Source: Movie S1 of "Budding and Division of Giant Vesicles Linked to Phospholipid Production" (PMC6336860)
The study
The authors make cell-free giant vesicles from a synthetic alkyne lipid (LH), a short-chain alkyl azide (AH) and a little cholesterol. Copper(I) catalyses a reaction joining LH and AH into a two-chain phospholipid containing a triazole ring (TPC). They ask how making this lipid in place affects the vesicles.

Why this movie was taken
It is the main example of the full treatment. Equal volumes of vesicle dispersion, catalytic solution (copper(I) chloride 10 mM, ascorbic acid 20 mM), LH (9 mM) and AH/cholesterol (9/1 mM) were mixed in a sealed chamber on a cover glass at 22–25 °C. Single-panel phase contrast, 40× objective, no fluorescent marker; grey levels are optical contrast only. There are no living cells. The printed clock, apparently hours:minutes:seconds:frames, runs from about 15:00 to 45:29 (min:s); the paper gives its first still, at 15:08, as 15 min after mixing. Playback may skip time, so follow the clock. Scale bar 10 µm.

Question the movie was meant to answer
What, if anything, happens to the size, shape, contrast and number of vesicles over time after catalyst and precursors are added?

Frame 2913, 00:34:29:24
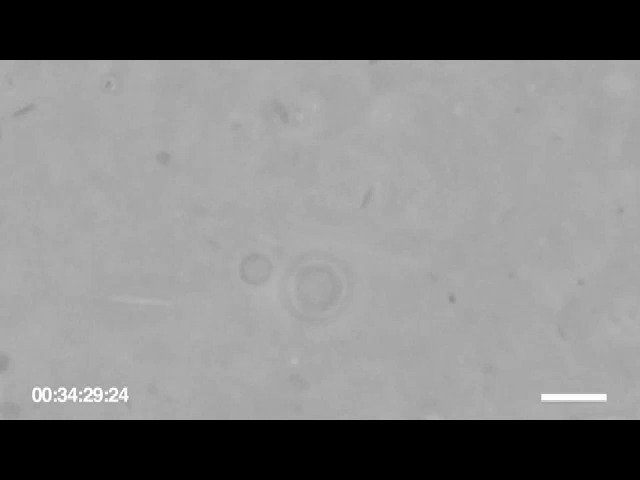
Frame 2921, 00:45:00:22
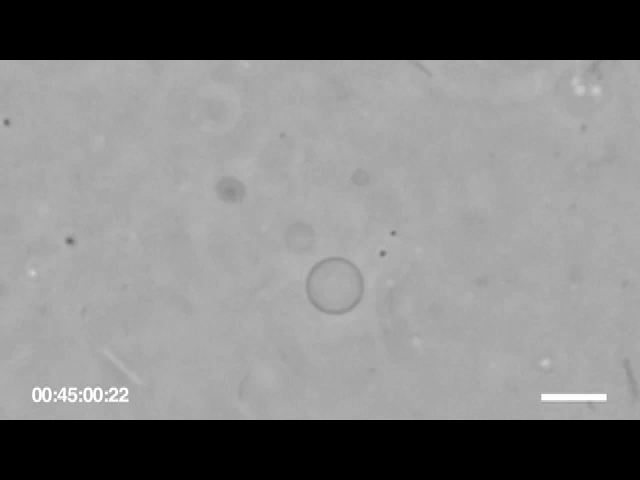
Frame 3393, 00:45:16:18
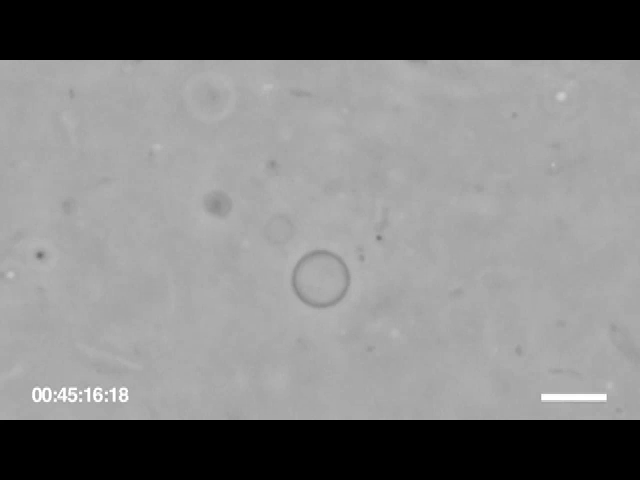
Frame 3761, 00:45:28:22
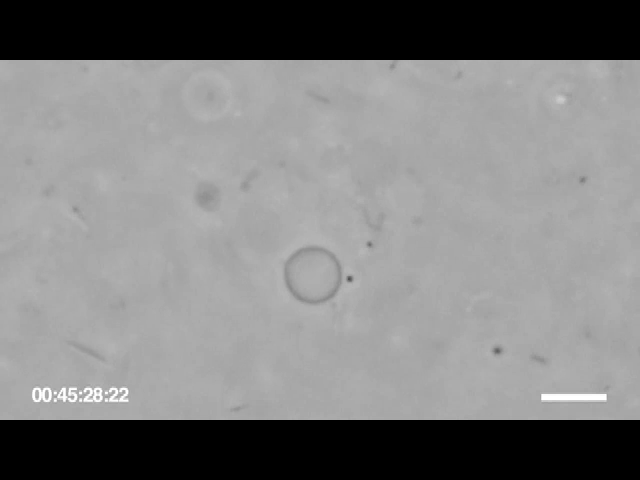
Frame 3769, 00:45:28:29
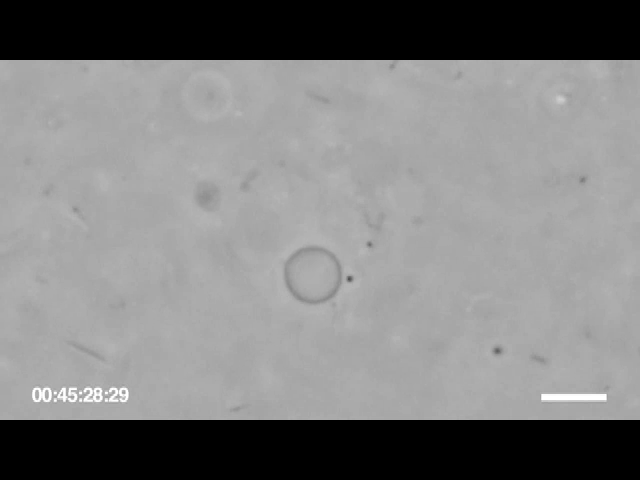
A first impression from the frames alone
Two dark particles stay beside the vesicle for 28 s and may be beads on a thin lipid strand. The notes call these free lipid particles that touch and leave. In the contact sheets, two dark dots, each under about 1 µm, keep returning in the same sector. By eye, the outer one stays roughly 10-12 µm from the vesicle centre. The inner one creeps round the rim, within a few µm of it, and their spacing stays about 3.5-6 µm. A faint wavy line lies beside the outer dot near 45:14-45:16 and again at 45:28. In water at room temperature, particles this small should wander several µm in 28 s. Repeated contact without escape could mean a leash: a beaded (pearled) membrane tube, lipid beads on a filament, or a remnant pulled from the membrane. Beaded strands would be another place for extra membrane to go, not counted in the two-sphere area budget. In some frames the inner dot is missing or may be the bright spot, so its identity is not continuous in the sheets.

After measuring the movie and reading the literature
One slow dot seems tailed; leash not shown
Two specks stay near one synthetic vesicle for 28 seconds; one is unusually slow and has a faint wavy tail beside it that points away from the vesicle, the other moves about as fast as loose particles, and a leash to the vesicle is neither shown nor fully excluded.

Several tests the claim needs are missing: full-rate tracks, proof that the tail moves with the dot, a membrane dye and a focus stack. What follows rests on one pair of dots beside one vesicle for 28 s.

The two specks are real and persist through the segment. The outer one stays 9.8-12.9 µm from the vesicle centre, the inner one ranges from the rim to 10.7 µm, and their spacing runs from 2.35 to 9.1 µm.

They differ. The outer dot is slow: its five automatic tracks give D 0.07-0.11 µm²/s, and 16 of 18 other dark-dot tracks in the segment are faster than all five, while two overlap. A small free sphere would almost never keep its distance band. A wavy dark tail lies beside it, V-shaped in the last second, at 60-80 degrees in five of six time blocks. By a background control run for one block, three of six blocks pass the 5% level and none the 1% level. The likeliest reading, about 60%, is the end, bead or kink of a flexible filament whose length supplies the drag. That dot and tail are one object, and lipid, is inferred.

The tail points away from the vesicle. After drift correction the outer dot shares no more motion with the vesicle than an unconnected blob does (0.17 and 0.17). Still, some measurements lean toward a leash: without one, an object this slow keeps the band in only 5-14% of simulations; the 0.93 s correlation with the vesicle is 0.24 against the blob's 0.12; and faint strands could not be recovered when injected.

The inner dot moves about as fast as other loose dots, and touches the rim and leaves. Yet its displacement relative to the vesicle levels off near 10 µm², below free diffusion at 15 s. Free particles stay this close in 15-20% of simulations, perhaps 3-5% if they must also stay near focus. It was chosen because it stayed, and an isolated dot flattens too, so this is open. Two beads on one strand is unlikely: steps are uncorrelated and spacing is not fixed.

Rods and loops are present at 15:00, before budding, so a stray filament need not come from this vesicle. No tailed dot was seen in 3 other movies, but particles are rare there, and 3 of 4 tracks in S2 are also slow and were not examined.

The source text read, Figs 2-3 and the supplement captions do not mention such objects. Figs 1 and 4 and the S4-S16 images were not opened. Membrane pearling is known. A slow dot with an apparent tail is there; the leash and missing membrane area are not shown.

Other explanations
1. One or both dots on a slack, unseen membrane tube to the vesicle: about 15%. For: points (a)-(e) above; a strand of 3 grey levels injected toward the vesicle still read +0.19, not dark, so a faint strand is not excluded. Line contrast in one of six blocks was slightly dark (-0.56, row SD 0.51). Against: tail points away; direction to vesicle is bright in 5 of 6 blocks and neutral in one; outer distance drifts from 12.9 to 9.8 µm.
2. Both dots beads on one strand: about 5%. For: same sector. Against: spacing 2.35-9.1 µm, step correlation 0.10 and -0.02, seven-fold different step variance, no line seen between them.
3. Outer dot stuck to or slowed by a surface: about 12%. For: low mobility, sublinear displacement (0.74 µm² at 1.9 s, 1.5 at 7.5 s). Against: nothing decisive; no fixed glass marker was available.
4. Tail is a separate object or static background beside a slow dot: about 8%. For: the outer dot moves little, 3 of 6 blocks fail the 5% level, angle differs in the first block. Against: the tail meets the dot in repeated frames.
5. Brief attraction of the inner dot to the rim: possible with any of these; it touches at 3361, 3585, 3676-3697, 3746 and leaves.
6. Codec or focus artefact: under 2% for the dots, which recur through four refocusings.

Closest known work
Nearest opened: PMC6336860 (source): same movie; budding and two-circle area; no outside particles or filaments discussed. Left as new: only a description of one slow, apparently tailed dot near one vesicle.
PMC9224789 (review, passages opened): pearling of vesicles driven by light-switchable lipids; pearling is not shown here.
PMC6334941 (theory, passages opened): an enclosed bead in a pulled membrane tether has greatly reduced mobility; a lead for a slow bead on a tube, not a test.
PMC6336818 (word search opened, no match for tubes or filaments). PMC6502804 (passages opened): nothing comparable.
PMC6081385 (only title and abstract seen): vesicles with inward nanotubes. PMC11638963 (only title and abstract seen): chemically driven budding.

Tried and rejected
Shared-reference drift correction gave outer-vesicle r = 0.47, inflated because the same noisy reference is subtracted from both; split references give 0.17, equal to the unconnected blob. A first cross-movie detector run found nothing, even in earlier S1; rerun with a lower threshold and S1's last segment as positive control. Counts of elongated objects per segment depend on contrast and compression and are not used as a trend. The strand-exclusion test is insensitive: injected strands of 3, 6 and 12 grey levels read +0.19, -1.23 and -4.09. A tracking run crashed. Literature searches gave no match in this chemistry. Withdrawn from my first draft: that free diffusion of the inner dot is 'not surprising', and that the direction to the vesicle is bright in every block.

